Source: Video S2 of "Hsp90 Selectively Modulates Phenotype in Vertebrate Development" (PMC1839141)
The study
The authors partly reduce Hsp90 function in early zebrafish embryos with chemical inhibitors (radicicol or 17AAG) or morpholinos, and ask what this does to the development of different wild-type and mutant strains. Heart looping, the bending of the heart tube that places the ventricle and atrium relative to each other, is one of the features scored.

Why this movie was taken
It is one of a set of example movies of heart looping, to be compared with each other. The set includes drug-treated embryos; this one appears to serve as the reference, but its strain and treatment are not stated. It is a single-panel greyscale light-microscope movie of a live embryo, with no fluorescent marker. According to the methods, looping was scored in ventral view, in partially anaesthetised embryos at 48–72 h after fertilization, under an inverted microscope; the exact age here is not given. There are 100 frames. Frame interval, playback speed and scale are not given, and no left/right labels are printed.

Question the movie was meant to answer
How are the heart chambers arranged relative to each other and to the left-right axis of the embryo?

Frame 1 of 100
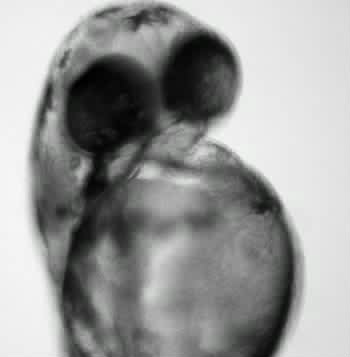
The heart of this zebrafish embryo is a two-chambered pump that lies beneath the head, against the front of the yolk. Blood normally returns across the yolk surface into the thin-walled atrium, passes the atrioventricular canal into the thicker ventricle, and leaves through the outflow tract to the arches and head. In other work, left-sided Nodal signalling directs the early heart tube leftward, and the tube then bends so that the ventricle usually comes to lie on the embryo's right and the atrium on its left. The study asks whether lowering Hsp90, which stabilises many signalling proteins, alters such outcomes; this embryo probably shows the reference arrangement.

The embryo has densely pigmented eyes, branched melanophores on head and yolk, and a head still bent over a large yolk, consistent with roughly two days of development. Translucent tissue with fine oblique borders fills the narrow space between eyes and yolk, where the heart should lie, and the pericardium is not obviously swollen. One still frame cannot show beating or separate the chambers reliably; their alternating contractions should do that. Both eyes are visible but the body is turned obliquely, so left and right must be judged from the embryo's own axis, assuming the image is not mirrored.

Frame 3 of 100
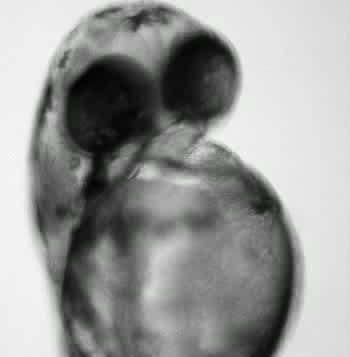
The heart wall is probably moving within a beat, because the change is confined to the narrow space between eyes and yolk while the eyes and pigment cells stay put. Under a thin domed covering between the far eye and the yolk, probably the front of the pericardium, grey tissue darkens and spreads inward, narrowing a bright patch beside the translucent tissue under the far eye. Over the same two frames that translucent tissue lightens a little. One part of the heart filling with blood while another empties would do this, and so would a single chamber swinging outward. The shift is small and the image is compressed, so neither the phase nor the chamber can be assigned yet.

The embryo's back and probable ear lie on the same side as the nearer eye, with the yolk opposite, so we see it from its right-ventral side if the image is not mirrored. The nearer eye is then the right one. The looping direction remains open until two chambers contract in alternation.

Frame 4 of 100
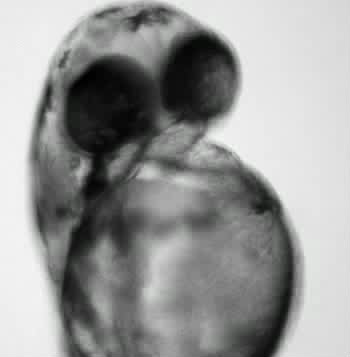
The heart passes through the fastest step of its beat, changing in two places at once within a single frame. Under the pericardial dome, the grey tissue in the outer part thins and clears, so the bright area spreads toward the dome's edge and fine oblique borders appear in it. In the same frame the tissue nearer the head, beneath the lower corner of the translucent tissue, darkens about as strongly, and the pale strip on the yolk side of the dark band dims with it. The eyes and yolk melanophores stay in place, so this is not movement of the whole embryo.

Blood and folded wall block more light than clear pericardial fluid, so one chamber emptying into its neighbour would look like this. A single chamber swinging inward would also clear one place and darken the next. If the nearer eye is the right one, the dome part lies toward the embryo's left, where the atrium is expected; that identity is still a guess.

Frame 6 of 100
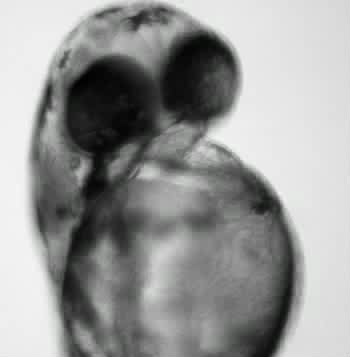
The heart holds the state it reached in the last step: the dome stays clear, brightening slightly further toward its edge, and the tissue nearer the head stays dark. The strip of dome closest to the yolk is already turning grey again, so the next stage of the beat seems to begin there. The dark band thickens next to the lower corner of the translucent tissue and blurs further out. If darkness reports blood, the inner part is full and the dome part is empty at this moment, but wall movement could give the same shading.

Blood is probably returning over the yolk. Fine speckles drift in a consistent direction, from the flank on the near side across the yolk toward its front, below the large melanophore, while the melanophore itself stays put. At this age venous blood normally crosses the yolk in broad channels to the atrium. Single cells cannot be followed, and the texture right beside the melanophore shows no clear direction yet.

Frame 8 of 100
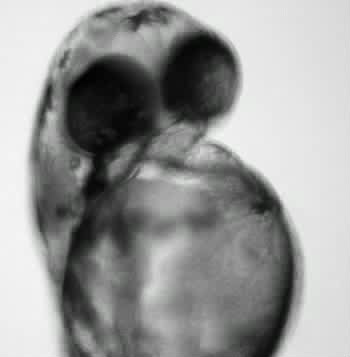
The heart is now reversing the last step, more slowly, and its two moving parts again change in opposite senses. Under the pericardial dome, grey tissue returns and the broad bright area shrinks to a smoother, rounded patch beside the translucent tissue. At the same time the tissue nearer the head lightens. The dark band loses its thick, blurred end there and becomes a thinner, more continuous slope, while the pale strip on its yolk side brightens. The eyes and large melanophore hold still, so the whole embryo is not moving.

A dome-side chamber refilling while its neighbour empties would produce this exchange. A single heart tube tilting outward could look similar, although the lightening reaches well beyond the bright patch, onto the far side of the dark band. The opposed motion is thus visible, but it is not yet clear whether it belongs to two chambers, so systole, diastole and the looping direction remain unassigned.

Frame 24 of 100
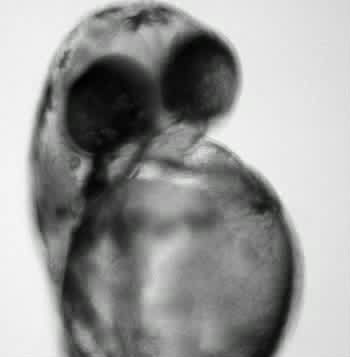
The heart is beating regularly, with the same sequence recurring every seven to eight frames and no visible change in its resting arrangement. Two neighbouring parts alternate in every beat. When the dome clears, within one or two frames, the tissue nearer the head darkens; over the next four or five frames the grey returns to the dome while the inner tissue lightens. Frame 24 is late in that return, with a compact bright patch and mottled grey outside it.

The two parts are probably the two chambers, exchanging blood. The sudden, simultaneous step fits an atrium under the dome contracting into a ventricle nearer the head, and the slow phase fits the atrium refilling while the ventricle empties. The reverse assignment or one swinging tube is not excluded. Speckles keep drifting across the yolk from the near flank toward its front, below the large melanophore, as venous blood returning to an atrium would. If the nearer eye is the right one, the atrium would lie toward the embryo's left.

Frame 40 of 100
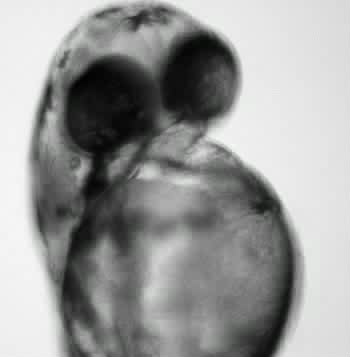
The heart keeps its rhythm and resting arrangement: just over two beats on, its cycle still takes seven to eight frames, and the dome has returned to nearly the same compact bright patch with grey material outside it. Within the latest beat, the patch broadens toward the dome's edge within a frame, stays broad for about two more, then narrows more slowly as the grey returns. This repeated asymmetry fits a thin-walled chamber contracting quickly and refilling gradually, although a chamber swinging through the light path could look similar.

The tissue nearer the head does the opposite, darkening as the dome clears and lightening as it greys. The dark band beside it is broader and softer in the clear phase and narrower and darker at the end. A neighbouring chamber filling as the dome chamber empties would explain both. Returning blood continues to drift over the yolk toward its front, behind the dome. Atrium and ventricle are therefore probable rather than proven, and the looping direction is not settled.

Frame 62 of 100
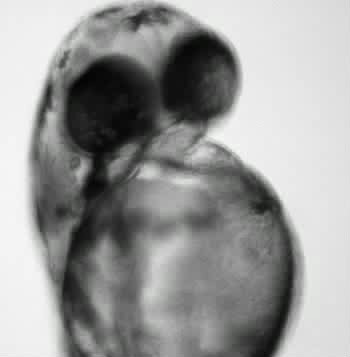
The heart keeps pumping at the same pace, with seven to eight frames per beat and the same resting arrangement about three beats after the last note. The pericardium has not swollen, and the eyes and large melanophore stay in place, so the heart shows no sign of failing or shifting. In other zebrafish of two to three days the heart beats a little over twice a second, with or without tricaine (PMC13498993); at that rate, seven frames sample each contraction only coarsely.

In the latest beat, the grey under the pericardial dome is most extensive at frame 55 and clears mainly within the next frame, with the dome clearest at 58. It then returns over four frames and is nearly complete by the end. Quick emptying and slower refilling of the dome chamber still fit. The tissue nearer the head again darkens as the dome clears and lightens as it greys, as a second chamber filling and emptying in alternation would. Which is atrium remains an inference.

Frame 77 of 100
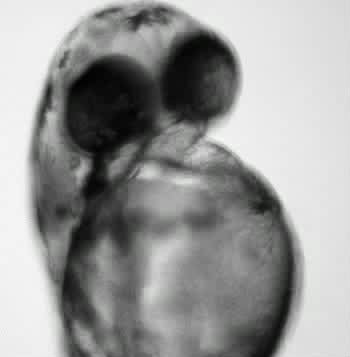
The heart keeps its rhythm and resting arrangement. About two beats on, the cycle still takes seven to eight frames, and the pericardium is not swollen, so there is no sign of failing output or fluid build-up.

In the latest beat, the grey material under the pericardial dome clears mostly within one or two frames, is clearest at frame 73, and then returns over about four frames, ending mottled with oblique lines. Clearing is therefore again faster than return, and the tissue nearer the head darkens and lightens in opposition. A dome-side chamber emptying quickly into its neighbour and refilling slowly would do this.

Speckles sweep over the yolk from the near flank toward its front, while others along the far edge move forward and inward, so two streams come together below the large melanophore. This is probably venous blood from the two sides converging on the heart. Such veins normally drain into the atrium, so their meeting just behind the dome modestly favours an atrium there. The final entry into the heart cannot be followed, so the looping direction is supported but not proven.

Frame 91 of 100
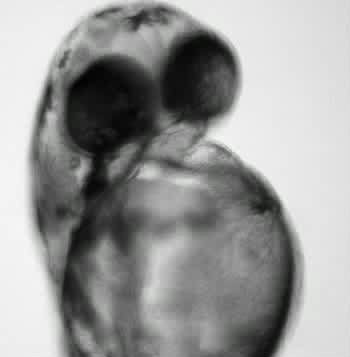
The heart is still beating steadily in the same resting position. Two beats on, the tissue under the pericardial dome has returned to nearly the same state, with a compact bright patch beside the translucent tissue and mottled grey outside it. The pericardium remains unswollen, so the heart shows no sign of slowing or of fluid building up around it.

In the latest beat, the grey clears abruptly within about a frame, the bright area stays broad for about four frames, and the grey then returns. The tissue nearer the head darkens at the same abrupt step and lightens again during the return, which fits two chambers exchanging blood better than one moving alone.

On the yolk just beyond the large melanophore, a faint dark spot and surrounding curves keep their place, so part of that texture is probably fixed yolk surface. Finer speckles around it still drift, from the near flank forward and from the far edge inward, so venous return toward the region behind the dome continues. An atrium on the dome side remains the better guess, without proof of the looping direction.

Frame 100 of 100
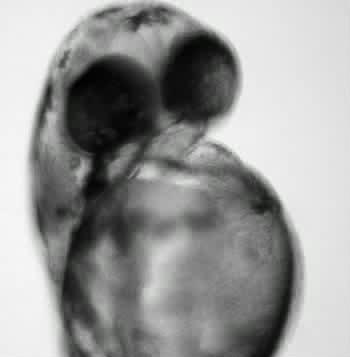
The heart ends the movie still beating at its earlier pace, having gone through a little over one more beat. The grey material under the pericardial dome has begun to clear by two frames into the interval, is clearest around frame 95, and returns as mottled grey from frame 97. By the last frame it is only starting to clear again, first along the yolk side. The tissue nearer the head runs opposite to it, darkest near frame 94 and lightest near 99. The final state is therefore the start of another beat, not a lasting change in the heart.

This steady cycle, the unswollen pericardium and the speckles still drifting forward over the yolk suggest a heart that is moving blood without obvious fluid build-up. The dome-side part, toward the embryo's left, is probably the atrium and the part nearer the head probably the ventricle. From this oblique side the left-right and front-back offsets of the chambers are mixed, so the movie fits normal looping without confirming it; a squarer ventral view would be needed.

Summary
The embryonic heart pumps by alternating contraction: blood normally enters the thin-walled atrium, then passes through the ventricle to the head and body. In this embryo the heart beats steadily under the head, against the yolk. Clearing of the tissue under the pericardial dome begins 13 times in frames 1–100, every 7 or 8 frames (7.4 on average), with little change in strength. In each beat, the grey tissue under the dome clears within one or two frames, as at frame 4, and returns over four or five, reaching a mottled state as at frames 24, 40, 77 and 91. The tissue nearer the head does the opposite in every beat, darkening as the dome clears and lightening as it greys. This fits two chambers exchanging blood, the dome one emptying quickly and refilling slowly. Single blood cells are not resolved, but speckles drift across the yolk from the near flank and from the far edge, meeting at its front behind the dome, as returning venous blood would. The eyes and pigment cells stay in place and the pericardium does not swell, so the heart shows no sign of failing.

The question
The movie answers this in part. Two neighbouring regions beat in opposition: one under the dome toward the far eye, one nearer the head beneath the translucent tissue (compare frames 3 and 4). The dome region is probably the atrium, because it empties suddenly just as the other darkens, its cycle starts at the yolk side, and the venous streams meet behind it. If the image is not mirrored, we see the embryo from its right-ventral side, so the probable atrium lies toward its left and the probable ventricle to the right of it, as in normal looping. The chambers have no clear outlines, though. A single swinging tube or the reverse assignment is not excluded, and this oblique view mixes left-right with front-back offsets. Normal looping is therefore favoured, with moderate confidence, and reversed looping is not ruled out.

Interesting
Both the clearing and the return of the grey tissue start at the yolk side and move toward the dome and head. This could be contraction and filling spreading from the venous end of an atrium, or a chamber tilting. The sweep is fairly certain, its cause is not. High-speed imaging of labelled heart muscle and red cells would separate these.

The dome's outline near its top moves inward slightly as the dome clears and outward as it greys, on average over the beats by less than one pixel. The chamber may press on a closely fitting pericardium, so little fluid may separate them. My confidence is low to moderate, since brightness changes beneath the edge could shift it; tracking the outline against chamber volume would test it.

Each beat starts within about half a frame of a perfectly even rhythm, suggesting stable pacemaking despite the partial anaesthesia described in the methods. I am fairly sure of the regularity, but coarse sampling hides small variations. Faster recordings with known timing, compared across anaesthetic doses and Hsp90 inhibition, would show whether rhythm changes separately from looping.

